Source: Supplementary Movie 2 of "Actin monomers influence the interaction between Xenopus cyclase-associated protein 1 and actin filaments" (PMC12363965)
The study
The authors use high-speed atomic force microscopy (HS-AFM) on purified, unlabelled proteins to examine how XCAP1, either free of actin or in its native complex with actin monomers, interacts with actin filaments.

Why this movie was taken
It films the XCAP1-actin complex, purified from Xenopus laevis oocytes, with filaments of rabbit skeletal muscle actin lying on a mica-supported lipid bilayer in buffer. No cells are present. The complex was used at 20-100 nM. The image is a height map, not fluorescence: brighter means taller, with a colour range of 0-12 nm (printed as Z). The long strands are actin filaments. Arrowheads added by the authors mark particles of the complex (blue: small; green: large). Single panel, after an opening title card. Scan area 300 × 150 nm (200 × 50 pixels), 0.33 s per frame; the printed clock reads 9.7 s at the end. Filament polarity is not known.

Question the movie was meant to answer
Does the XCAP1-actin complex interact with actin filaments and, if so, where and for how long?

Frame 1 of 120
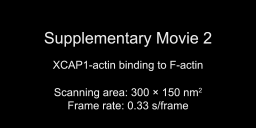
The system is a two-part reconstitution: skeletal muscle actin filaments held on a lipid bilayer, and XCAP1 that still carries its actin monomers from the oocyte. An actin filament is a two-stranded helix of subunits, with half-turns about 36 nm apart, a fast-growing barbed end and a pointed end. In other work, CAP proteins recycle actin. Their N-terminal half oligomerises and works with cofilin to sever filaments and to speed subunit loss from pointed ends (PMC8113726, PMC6876575). Their C-terminal half binds ADP-actin monomers and promotes exchange to ATP, readying them for reassembly; when monomers are absent it can also speed loss from barbed ends (PMC10692737).

Because the complex already holds monomers, four actins on four XCAP1 in the native form (PMC8113726), it might be expected to act only on the soluble pool. The experiment asks whether it also contacts filaments, at an end or along the side, and whether it stays or leaves quickly. Side binding, end binding and chance collision would each imply a different role. With one image every 0.33 s, briefer contacts could be missed, and with polarity unknown, a bound end could not be named barbed or pointed from the images alone.

For now the state of the proteins is unknown: this frame is only the title card, which announces XCAP1-actin binding to F-actin, and no filament or complex is visible yet.

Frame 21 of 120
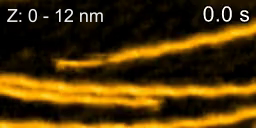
At time zero the actin filaments lie intact on the bilayer, and no complex can be confidently identified on any of them. They offer both kinds of target: long sides and two free ends, one on the upper filament and one on the lower member of a closely paired couple, while another filament runs along the lower edge. Taller patches recurring along the strands, roughly every 40 nm, fit the half-turns of the actin helix (about 36 nm) within the error of this image, so any bound particle must stand out from that pattern.

The upper filament looks thinner over its last 60 nm or so. Probably this end is loosely held and shifts while the tip scans it; a stretch that has lost subunits from one strand is possible, but one image cannot tell. The faint low patch beyond this end could be a passing protein or bilayer noise. No particle is marked yet, so neither binding nor its duration can be judged.

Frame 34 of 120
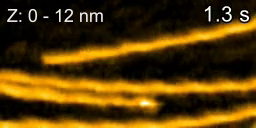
A tall particle, probably an XCAP1-actin complex, now sits on the lower filament of the pair, roughly 15-20 nm short of its free end. It stands well above the helical crests and was absent one scan earlier, at 1.0 s, so it arrived within about 0.3 s. This looks like a landing on the side near the end rather than capping of the terminal subunits, but no arrowhead identifies it and one scan cannot give a dwell time. At 0.7 s the pair's other filament carried two raised spots that were gone by 1.0 s. The larger stood clearly above every other crest in that scan, so it may have been a brief contact; the smaller could be crest noise.

The upper filament's end was mobile: it broke into streaks at 0.3 s, when it moved faster than the tip scanned, and had full width again by 1.3 s. That favours a loosely held end over a lost strand. Its tip now lies about 15 nm further out than at time zero, while the helical crests further back have kept their places. The end has therefore probably straightened or settled onto the bilayer; sliding would have carried the crests along, and several subunits would rarely add this quickly at nanomolar actin.

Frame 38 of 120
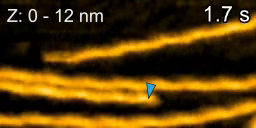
The particle that landed near the free end is an XCAP1-actin complex: the authors' arrowhead now marks it, in their small class, on the same 1.3 s scan. One scan later most of its height is gone. Only a slight rise remains beside the arrowhead, no higher than helical crests elsewhere, so the complex has either left or dropped to a lower position on the filament. If it left, it stayed for roughly one scan, less than about 0.7 s. That suggests a weak, quickly reversible contact with the filament side, although a chance collision would look similar and repeated landings are needed to tell them apart.

The filament's end has not visibly retreated, so this visit caused no resolvable subunit loss. Meanwhile the upper filament's last 30 nm or so has become low and streaky again, with its tip in the same place, which further supports a loosely held end rather than disassembly.

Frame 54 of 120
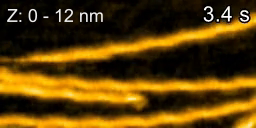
The XCAP1-actin complex keeps making brief contacts with the sides of filaments. At 2.7 s a large particle, tall enough to reach the top of the 12 nm scale, sits on the lowest filament far from any visible end. It is absent at 2.3 and 3.0 s, so it stayed under about 0.7 s and left the filament unbroken. In the same scan a small particle is marked on the paired filament, about 15 nm from its free end, where the first one landed. That site was already somewhat raised at 2.3 s, dips at 3.0 s and at 3.4 s is nearly as tall as in the marked visit.

Return to one spot suggests repeated weak binding there, but it coincides with the last helical crest, so a bobbing end could add height. Large and small particles may be whole complexes and smaller parts, or different orientations.

The paired filament's end has not measurably shortened: the crests of all the filaments shifted about 15 nm together between 2.0 and 3.0 s, as expected from stage drift. The upper filament's end breaks into streaks at 2.7 s, and by 3.4 s its tip lies 20-30 nm further out, more than the drift gives. Its crests moved only with the drift, so the extra reach probably comes from the loose end coming to rest on the bilayer, or less likely from growth, rather than from sliding.

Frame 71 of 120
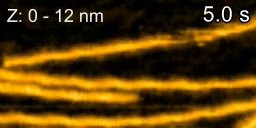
The complexes go on binding the sides of filaments and letting go, and one visit now spans two scans. The particle that appeared near the paired filament's free end at 3.4 s is marked by the authors. It stays at 3.7 s and is gone by 4.0 s, a stay of roughly 0.3-1 s. At 4.4 s the same site, still about 15 nm from the end, carries a taller particle, while two others sit far from any visible end, on this filament and the lowest one. All three have lost their height by 4.7 s, although two arrowheads remain. Those distant landings show that a bobbing end is not required, and the repeats favour weak, reversible side binding.

The paired filament has not measurably shortened beyond drift. It offers the only clear free end for most of this time, because the upper filament's tip lies at or beyond the edge of the scanned area from 3.7 to 4.7 s. The upper filament develops sideways steps at 4.0 and 4.7 s and a frayed-looking stretch at 5.0 s. It was continuous at 4.4 s, so this is probably a loosely held segment shifting under the tip rather than severing.

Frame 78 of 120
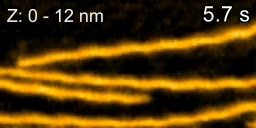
No complex is clearly bound in the 5.4 and 5.7 s scans, so the filament sides go back to being mostly empty between visits. The favoured site near the paired filament's free end stays at ordinary filament height, and no particle is marked on any strand. That fits weak binding at nanomolar concentration, with complexes leaving quickly and no visible build-up on the filament. A thin tall streak on the edge of the pair's other filament at 5.4 s could be a passing complex, but it is gone by 5.7 s and too slight to count.

The upper filament's frayed stretch is continuous again at 5.4 s and remains so at 5.7 s, which supports a loosely held segment moving under the tip and argues against severing. Both free ends shift about 13-17 nm in the same direction. This would shorten one filament and lengthen the other, so shared stage drift explains most of it better than subunit loss or growth.

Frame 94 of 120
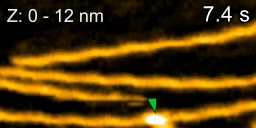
A large XCAP1-actin complex has bound the side of the lowest filament and is staying longer than any earlier visitor. The filament sides carried no marked particle through 6.4 s. The complex then appears at 6.7 s and remains at 7.0 and 7.4 s, a stay of at least about 0.7 s so far. It saturates the 12 nm scale and holds its place within a few nanometres, so it is anchored rather than sliding. This makes a chance collision less likely. It sits on the side of its own filament, whose ends are out of view, but almost opposite the paired filament's free end, only about 25 nm away. Its size could reflect a whole oligomer making several contacts at once, which would slow release, but that is a guess. The filament continues on both sides; the complex hides the stretch beneath it.

The paired filament's last 40 nm or so splits into thin streaks at 7.4 s. This is probably a mobile end, perhaps jostled by the nearby complex, since fraying like this has reversed on the upper filament, whose tip again faded at 6.4 s and recovered by 6.7 s.

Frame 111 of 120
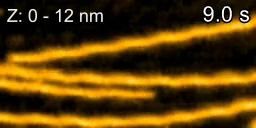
The large XCAP1-actin complex has let go of the lowest filament after the longest stay so far. It is present in six consecutive scans, from 6.7 to 8.4 s, and gone at 8.7 s, where only the arrowhead remains, so it stayed about 1.7-2.3 s. It stays above the 12 nm ceiling and in the same place until the last of these scans, then disappears within one scan, so it probably detached whole. Because the scale is saturated, loss of smaller parts from its top beforehand could have gone unseen. A lower flank beside it may be part of the complex touching the bilayer, which could have helped hold it there.

The stretch it had hidden is continuous and of ordinary height at 8.7 and 9.0 s, so even this long visit caused no visible severing or subunit gap. The paired filament's end regained full width by 8.0 s, with the complex still bound, and had not measurably retreated by 9.0 s. Its splitting was therefore movement, and the complex's presence alone does not account for it. The upper filament's end likewise thinned at 8.4 s and recovered by 8.7 s.

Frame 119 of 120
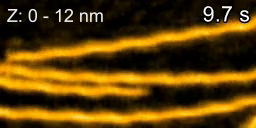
Two more small XCAP1-actin particles make a brief visit to the side of the lowest filament. Both are absent at 9.0 s, marked at 9.4 s and gone by 9.7 s, so each stayed less than about 0.7 s. They sit about 34 nm apart on two neighbouring helical crests, close to one half-turn, perhaps because equivalent subunits face upward there. However, the whole length of this filament reads taller in that one scan while the other filaments do not, and its unmarked crests rise too. Part of the extra height therefore probably comes from tip tracking, and these two are less certain than the earlier visits.

The filament is continuous afterwards. The paired filament's end lies about 10 nm further back, equal to three or four subunits, but it has shifted as much before, so subunit loss cannot be claimed.

Over the movie, the complex contacts filament sides weakly and reversibly, usually for under a second and once for about 2 s. No stable end binding or severing is visible, although faster contacts could be missed. What these contacts do for actin turnover remains open.

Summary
XCAP1, carrying its bound actin monomers, visits actin filaments from solution, holds their sides briefly and leaves. At time zero no complex was identifiable on the filaments. The first marked one landed at 1.3 s, about 15-20 nm short of the paired filament's free end, and the same site was occupied again at 2.7, 3.4-3.7 and 4.4 s. Other complexes bound far from visible ends at 2.7 and 4.4 s, and two less certain small ones at 9.4 s. Most were seen in a single scan, so they stayed under about 0.7 s. From 6.7 to 8.4 s one large complex held the lowest filament, then left within one scan, probably whole.

Between visits the sides were mostly bare, for example at 5.0-6.4 s, as expected for weak binding at nanomolar concentration. Filaments stayed continuous after every visit. Free ends and one internal stretch repeatedly thinned or frayed and then recovered, which fits loosely held actin moving under the tip better than disassembly.

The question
The XCAP1-actin complex does interact with filaments, on their sides, transiently. The movie answers this partly: whether and where are clear, while how long rests on few events. Frame 34 (1.3 s) shows a complex near, but not on, a free end; frame 94 (7.4 s) shows one on the side of a filament whose own ends are out of view, though a neighbour's free end lies about 25 nm away. Frames 71 and 119 show bare sides afterwards. Of ten marked visits, eight filled one scan (under about 0.7 s), one two scans (0.3-1 s) and one six (1.7-2.3 s). No stable end binding was seen, but only two free ends are visible, one of them at the scan edge for about a second, their polarity is unknown, and shorter contacts could be missed. Without a filament-only control, some small height changes could be crests or movement; an unmarked spot at 0.7 s was about as tall as marked ones.

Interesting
The complex repeatedly returned to a site about 15 nm from one free end. Subunits there may be more accessible or differently twisted, or one complex may be rebinding. Confidence is low, because a bobbing end could add height. Map landings on many polarity-marked filaments against filament-only controls.

The longest-held complex was large and had a flank apparently touching the bilayer. Several contacts may slow release. The other large particle, with a much smaller saturated top, left within about 0.7 s, and in the companion movie of actin-free XCAP1 marked visits last only one or two 0.2 s scans, with no particle this large. Confidence is low, with one long event. Compare dwell times by size, with oligomerisation mutants and different bilayers.

Between 1.3 and 9.7 s the upper filament's tip moved about 40 nm outward. Crests on the filaments drifted about 15 nm and came back, so drift explains little of it. The upper filament's own crests also kept their places, even at 5.7-7.0 s when the tip was about 30 nm out, which argues against sliding. A loose end settling onto the bilayer, or growth, remains. The displacement is fairly certain; its cause is not, because crests repeat every 40 nm and are poorly resolved at 3.7-5.0 s. Repeat without complex, at faster scan rates and known actin concentration.

